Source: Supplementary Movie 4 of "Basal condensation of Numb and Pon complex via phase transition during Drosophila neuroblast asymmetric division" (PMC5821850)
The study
The authors examine how Numb, a cell fate determinant in dividing Drosophila neuroblasts, binds its adaptor Pon, and how mixtures of the two proteins behave in the test tube and in cells.

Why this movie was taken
It is part of the in vitro work and contains no cells. Purified Numb PTB domain (Cy3-labelled) and the Pon N-terminal fragment A1B3 (residues 1-228, iFluor 488-labelled) were mixed, each diluted with unlabelled protein. The methods give 100 μM Pon and 300 μM Numb, in buffer in a thin glass flow chamber at room temperature, imaged on a Leica SP5 confocal microscope. One panel in green only; green is most likely the iFluor 488-Pon signal, and no separate Cy3 channel is seen in the frames checked. The paper calls the bright bodies droplets; the dark area is the surrounding solution. The printed clock runs from 00:00:00 to 00:09:56, read here as h:min:s (format not stated), about 4 s per frame over 152 frames. No scale bar is seen.

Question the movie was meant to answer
How do the size, shape, number and position of the droplets behave over time?

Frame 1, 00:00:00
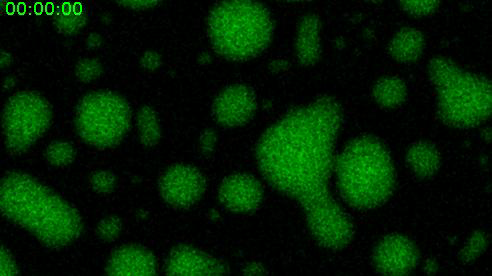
The system is two purified proteins that have separated into a protein-rich phase and a dilute solution. In dividing neuroblasts, the adaptor Pon helps gather Numb into a basal crescent, so that one daughter inherits this fate determinant. Here only the Numb PTB domain and Pon's N-terminal fragment remain, without membrane, cytoskeleton or kinases. Pon A1B3 probably carries several Numb-binding motifs and the PTB domain probably has more than one contact surface, so weak, repeated contacts could link them into a network that condenses above a threshold concentration. The movie tests whether that network flows: liquid droplets should fuse and round up under surface tension, while a gel or aggregate should keep its shape.

Demixing has already happened. The signal, most likely labelled Pon, is concentrated in bodies of many sizes and nearly absent between them; Numb is not seen separately, so its presence inside is inferred from the mixture. Many bodies are round, as surface tension would make them. Others are elongated, and the largest has lobes joined by a smooth, broad neck, suggesting droplets caught partway through merging, although pinning to the glass or slow, gel-like material could also hold such shapes. A large neighbour lies very close to it, apparently still separate. Only later frames can show whether these shapes relax.

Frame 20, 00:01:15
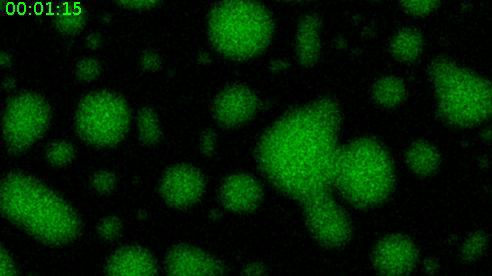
The condensed protein phase is flowing: the large neighbour has coalesced with the lobed body. A faint bridge shows at their closest point by about 11 to 23 s, is clear by 39 s, and has become a broad neck by 01:15. Blur could mimic the first contact, but not this steady widening. Surface tension probably drives it, pulling protein into the sharply curved neck because merging reduces the interface with the solution. For this to happen, the Numb–Pon contacts must probably break and re-form as the network rearranges. A tiny satellite beside the mid-sized droplet just above the condensate also joins its host by about 55 s.

The flow is slow, since both large partners keep their outlines and the older lobe still protrudes after more than a minute, suggesting a viscous liquid, perhaps with drag from the glass. Smaller shapes relax sooner, as expected for such a liquid: the little two-lobed body near the lower right is now a single oval. The concave side of the large upper-right body has also partly filled. Most isolated droplets barely change, which argues against rapid growth from solution.

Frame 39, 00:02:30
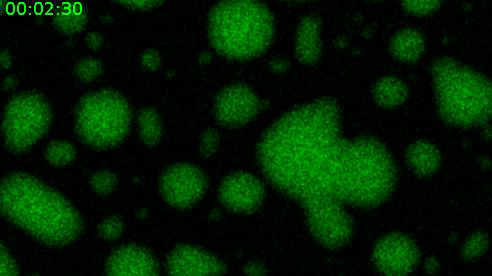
The merged condensate keeps flowing, and protein-rich liquid now fills the hollows between its three lobes. The neck to the former neighbour has widened to nearly that droplet's full width, with no visible seam in the Pon signal. The cleft between this droplet and the lower lobe has grown shallower, so less of the lobe stands out. Surface tension would act first on such sharply curved notches, where a little flow removes much interface.

The outer ends behave differently: the lower tip, the upper corner and the far side of the former neighbour have hardly moved. The condensate's outline covers about 7% more area than at 01:15, but isolated droplets broaden by about 10%, so a small shift of the optical section explains the gain without extra protein. Contact with the glass may be holding the edges, although high viscosity alone could also delay them.

The elongated droplets argue against complete pinning, because they are shortening slowly: the narrow upright one falls from about 2.3 to 2.1 times as long as wide, and the large one at left from about 2.0 to 1.9. The pointed mid-sized droplet still carries its absorbed satellite as a tip.

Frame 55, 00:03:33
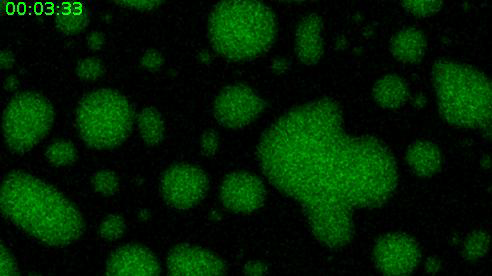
A droplet arriving from solution shows the protein phase wetting a surface. A tiny body passes near the large upper-right droplet at about 02:45, then lies compact and bright beside a round droplet to its left at 02:54. Within about 25 s it broadens roughly 1.5-fold in diameter while its peak Pon signal halves and its total signal stays similar. The protein is therefore probably spreading over the glass, since condensation from solution should build up gradually and raise the total; settling through the focal plane could add to the effect.

The condensate is still relaxing by filling its concave regions. The waist that set off the lower lobe has nearly gone, and the notch between the upper corner and the former neighbour is slightly shallower. The lower tip and upper corner have barely retracted, which fits viscosity with edges held by glass contact. All isolated outlines broaden by about 10% while the larger droplets dim, so the optical section is probably shifting toward their bases.

The mid-sized droplet above the condensate keeps the point left by its satellite, so even a small tip relaxes slowly here. The large upper-right droplet also takes in a small body at its lower edge, with a firm link by about 02:50.

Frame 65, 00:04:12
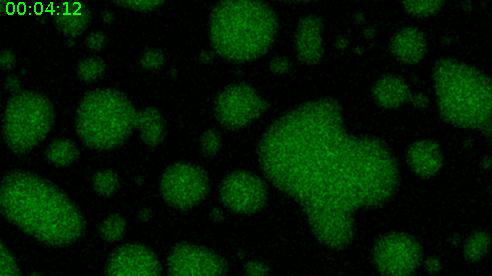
A second coalescence between sizeable droplets has begun: the large round droplet at left has joined the small oval beside it. The narrow gap shows faint Pon signal from about 03:41 and holds a clear, still thin bridge by 04:04 to 04:12. Neither droplet moved noticeably toward the other, so they probably met as their edges crept across the glass or touched outside the optical section, although a tiny droplet bridging the gap is also possible. The new neck shows that the protein phase can still fuse after four minutes, which argues against its surface having hardened by then.

Smaller contacts form in the same half-minute. The satellite above the far-left droplet now touches its host, and one beside the large droplet at top may be doing so. At right, the droplet that landed at 02:54 may also be touching its round neighbour, but the link is too faint to be sure. Spreading over the glass would bring such near neighbours together without any drift.

The large condensate has hardly changed. With its sharpest notches already partly filled, the remaining gentler curvature probably drives flow weakly, while its persistent lower tip and upper corner still fit viscosity with glass contact. The teardrop also keeps its point.

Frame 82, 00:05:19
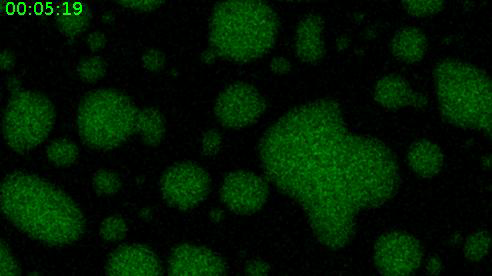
The protein phase is still liquid enough for new contacts to become necks after five minutes. Between the large round droplet at left and its small partner, the thin bridge has thickened into a short, broad neck, while both outer outlines barely move. The doubtful contact at right is now a real fusion: the small droplet's link to its round neighbour strengthens from about 04:36 and is a tapered neck by 05:19. The tiny satellites at the lower-left edge of the large top droplet and above the far-left droplet are also firmly linked to their hosts, though both still protrude as beads.

The teardrop has nearly rounded up, leaving only a slight bulge where its point was. Its tip was therefore slow to relax but not permanently pinned.

The large condensate continues smoothing slightly between its lobes, but its lower tip and upper corner persist. Faint signal in the gap to its left-hand neighbour could be an incipient bridge or just blur. All droplets dim by roughly 10 to 20% while isolated outlines broaden by about 6%. A shift of the optical section toward the droplets' bases explains both, whereas bleaching would not broaden outlines and dissolution should shrink them.

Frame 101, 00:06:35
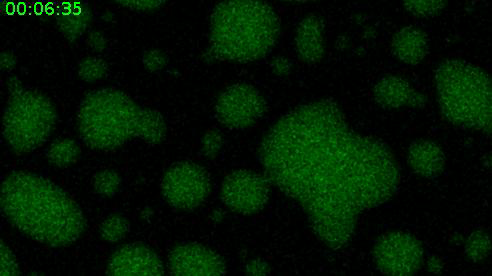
The protein phase is still coalescing after six minutes, and young necks are maturing. Between the large round droplet at left and its small partner, the waist has filled until it is nearly as wide as the partner, which now forms a blunt lobe. Its far end has barely retracted, so the slow pattern seen in the large condensate recurs at a smaller scale: sharp notches fill first and outer edges lag, probably through viscosity plus glass contact.

The large condensate also seems to be gaining a new partner. The doubtful signal toward its left-hand neighbour has become a narrow bridge by 06:35, although blur between such close edges is not fully excluded until it widens. At far left, the satellite joined earlier still stands out as a narrow projection, while the satellite of the large top droplet has become a taper.

The condensate's lower lobe blends more smoothly into the body, while its tip persists. The large elongated droplet at left keeps shortening, so its ends are not fixed. Isolated droplets keep their sizes, so fusion, more than visible exchange through solution, is changing this population.

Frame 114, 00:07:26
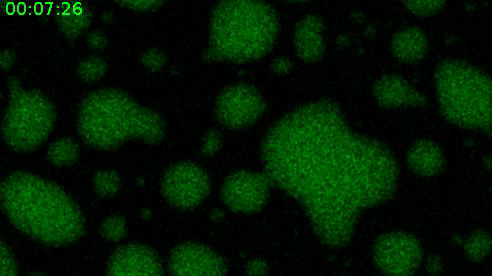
The protein phase is in a slow phase of relaxation, with recent fusions smoothing out and no clear new coalescence between sizeable droplets. The large round droplet at left and its small partner now share almost continuous outlines, with only a shallow notch left on the lower side. The partner's far end has barely retracted, so the pair is a blunt teardrop.

The bridge from the large condensate to its left-hand neighbour persists throughout and roughly doubles in width, and by 07:26 the neighbour's near shoulder is drawn toward it. This strengthens the case for real contact over blur, yet the neck remains far narrower than the first fusion's at a similar age. The cause may be a shallow contact near the glass, or slower flow as the material ages; one neck cannot separate these.

The smaller satellites at far left, at right and on the top droplet have become tapered extensions of their hosts, their necks filled but their tips still out. Near the lower-right edge, the former two-lobed body and a tiny neighbour are starting to touch. The Pon signal also brightens by almost a fifth, so the earlier dimming was mainly a reversible shift of the optical section, not bleaching.

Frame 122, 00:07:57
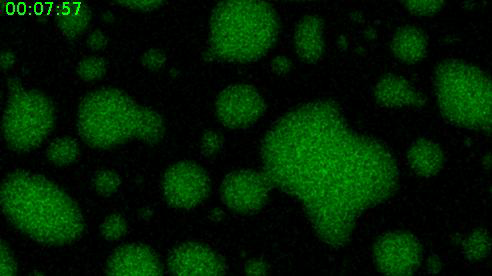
The larger bodies of the protein phase barely change over these 31 seconds, and no new fusion begins between sizeable droplets. One tiny contact matures: near the lower-right edge, a rounded body and its satellite are now linked by a faint bridge. The most informative large site is the bridge between the condensate and its left-hand neighbour, which persists without measurable widening. Surface tension should give the smaller, more curved neighbour the higher internal pressure and so push its protein into the condensate. Yet the neighbour keeps its size and nearly round far side, so little net transfer is visible. A narrow neck resisting viscous flow, with glass contact holding the edges, probably explains this; early gelling would look similar over so short a time.

The other fused shapes also hold: the partner of the large left droplet remains a blunt lobe, and the condensate's lower tip and upper corner stay out. The signal brightens further in nearly every droplet while outlines tighten slightly, as a moving optical section would produce, so there is still no visible sign of growth or shrinkage by exchange through the solution.

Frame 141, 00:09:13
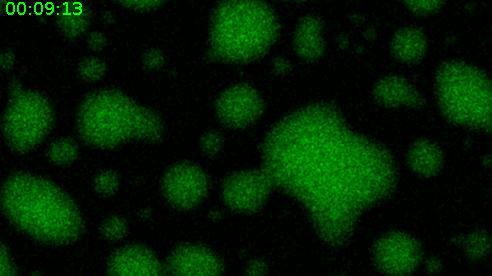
The protein phase is still fusing after nine minutes, and the slow neck between the large condensate and its left-hand neighbour is now widening. Its bridge thickens gradually from about 08:09, and by 09:13 it is about one and a half times its width at 07:57. This weakens the early-gelling reading I left open then: the Numb–Pon contacts can probably still rearrange, with viscosity and perhaps glass contact setting the pace. The neighbour's far side stays put, so neck filling again precedes any retraction.

Two droplets at the bottom edge are also beginning to join. Signal between them climbs steadily from about 08:21, while nearby isolated outlines tighten, so broadening blur cannot explain it. The tiny satellite near the lower-right edge now sits fused on its host.

The condensate's lower lobe is narrowing and dimming relative to the body, although its faint outermost edge hardly moves, and the upper corner is softening. Protein may be draining from the lobe toward the body while its rim is held by the glass.

A rising optical section would also trim thin regions, and it probably explains why several of the smallest bodies fade while the condensate stays bright, although slow dissolution cannot be excluded.

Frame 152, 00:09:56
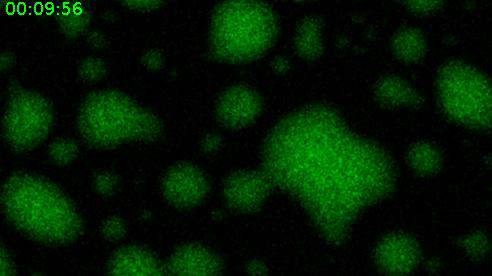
The protein phase ends the movie still relaxing, but only slightly changed over these 43 seconds. The neck between the large condensate and its left-hand neighbour is perhaps a little fuller, while the neighbour's far side remains in place. The large left droplet and its partner now taper almost continuously, as viscous flow fills the last shallow notch. The faint bridge between the two bottom droplets persists without clearly widening, which supports real contact at an early stage.

The joined neighbour looks dimmer than the condensate, which could mean that it is thinning as protein drains out. However, isolated small droplets dim by a similar amount while the condensate is as bright as at the start. An optical section now lying above the thinnest droplets is the safer explanation, and general bleaching must be small.

Across ten minutes, repeated fusion, neck filling and the slow shortening of elongated droplets support a viscous liquid with rearranging Numb–Pon contacts. The condensate's lower lobe is thinner but its faint tip still reaches almost as far as before, so rounding is incomplete, probably because glass contact adds to viscosity. Partial gelling remains possible, and Numb's own distribution is not visible here.

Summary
Purified Numb PTB domain and Pon's N-terminal fragment form a protein-rich phase, seen here through what is probably labelled Pon. The PTB domain recognises repeated motifs in Pon, building a network that demixes as liquid droplets [PMC8508713]. Surface tension can then drive fusion and rounding, while viscosity, and probably the glass, slow them.

Droplets were already present at 00:00:00. The large lobed body fused with its right-hand neighbour by 01:15, and liquid then filled the notches between lobes. A small satellite joined the droplet above by about 00:55 and was nearly absorbed by 05:19. A drifting droplet landed at 02:54, spread, and joined its neighbour by 05:19. The left pair bridged by 04:12 and formed a tapered body by 09:56. Other satellites joined between about 02:50 and 08:30. The large condensate also gained a left-hand neighbour through a narrow bridge by 06:35, which widened by 09:13, and two bottom droplets began to bridge after about 08:21. At the end, the condensate's upper corner had softened and its lower lobe had thinned, but the tip still protruded. Fusion therefore continued throughout, with rounding incomplete.

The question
The movie answers this well for fusion and only partly for size. Fusion makes larger bodies and reduces droplet number, with about ten joining events against one clear arrival from solution. Frames 00:00:00, 03:33, 05:19, 07:57 and 09:56 show this. Shapes smooth slowly: notches fill, the tapered body at upper right becomes oval, and elongated droplets shorten (the large left one from about 2.1 to 1.6 times as long as wide), but the condensate stays irregular. Most droplets stay near their starting positions. Isolated ones look up to about 20 to 30% larger in area mid-movie, then mostly return to their starting outlines as brightness recovers, so a shifting optical section, not lasting growth, explains most of that change. The behaviour supports a viscous liquid. It does not measure viscosity or molecular exchange, exclude partial gelling, show Numb, or reveal volume. In Supplementary Movie 5, a bleached droplet regains roughly half to two-thirds of its relative Numb signal within about 70 s, so Numb does exchange in such droplets.

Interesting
First, necks fill while outer edges lag, as in the left pair from 05:19 to 09:56. This could mean that glass contact holds the droplets; I am moderately sure, since viscosity contributes too and the ends of elongated droplets do retract. Three-dimensional imaging on passivated and untreated glass would test it.

Second, the condensate's first neck broadened within about a minute, whereas its left-hand neck stayed narrow for longer. The material may age, or the later contact may be smaller or pinned. Confidence in ageing is low. Photobleaching recovery and fusion of similarly sized droplets at several ages would help separate these.

Third, the droplet that landed at 02:54 broadened about 1.5-fold in diameter within some 25 s, while its peak signal halved and its total signal stayed similar. Spreading on the glass is the likeliest cause, and could close gaps between nearly stationary droplets and start fusions. Confidence is moderate for this droplet and low for the older ones, whose apparent broadening follows the optical section. Tracking volume and contact angle, with a Numb channel and fixed focus, would test it.

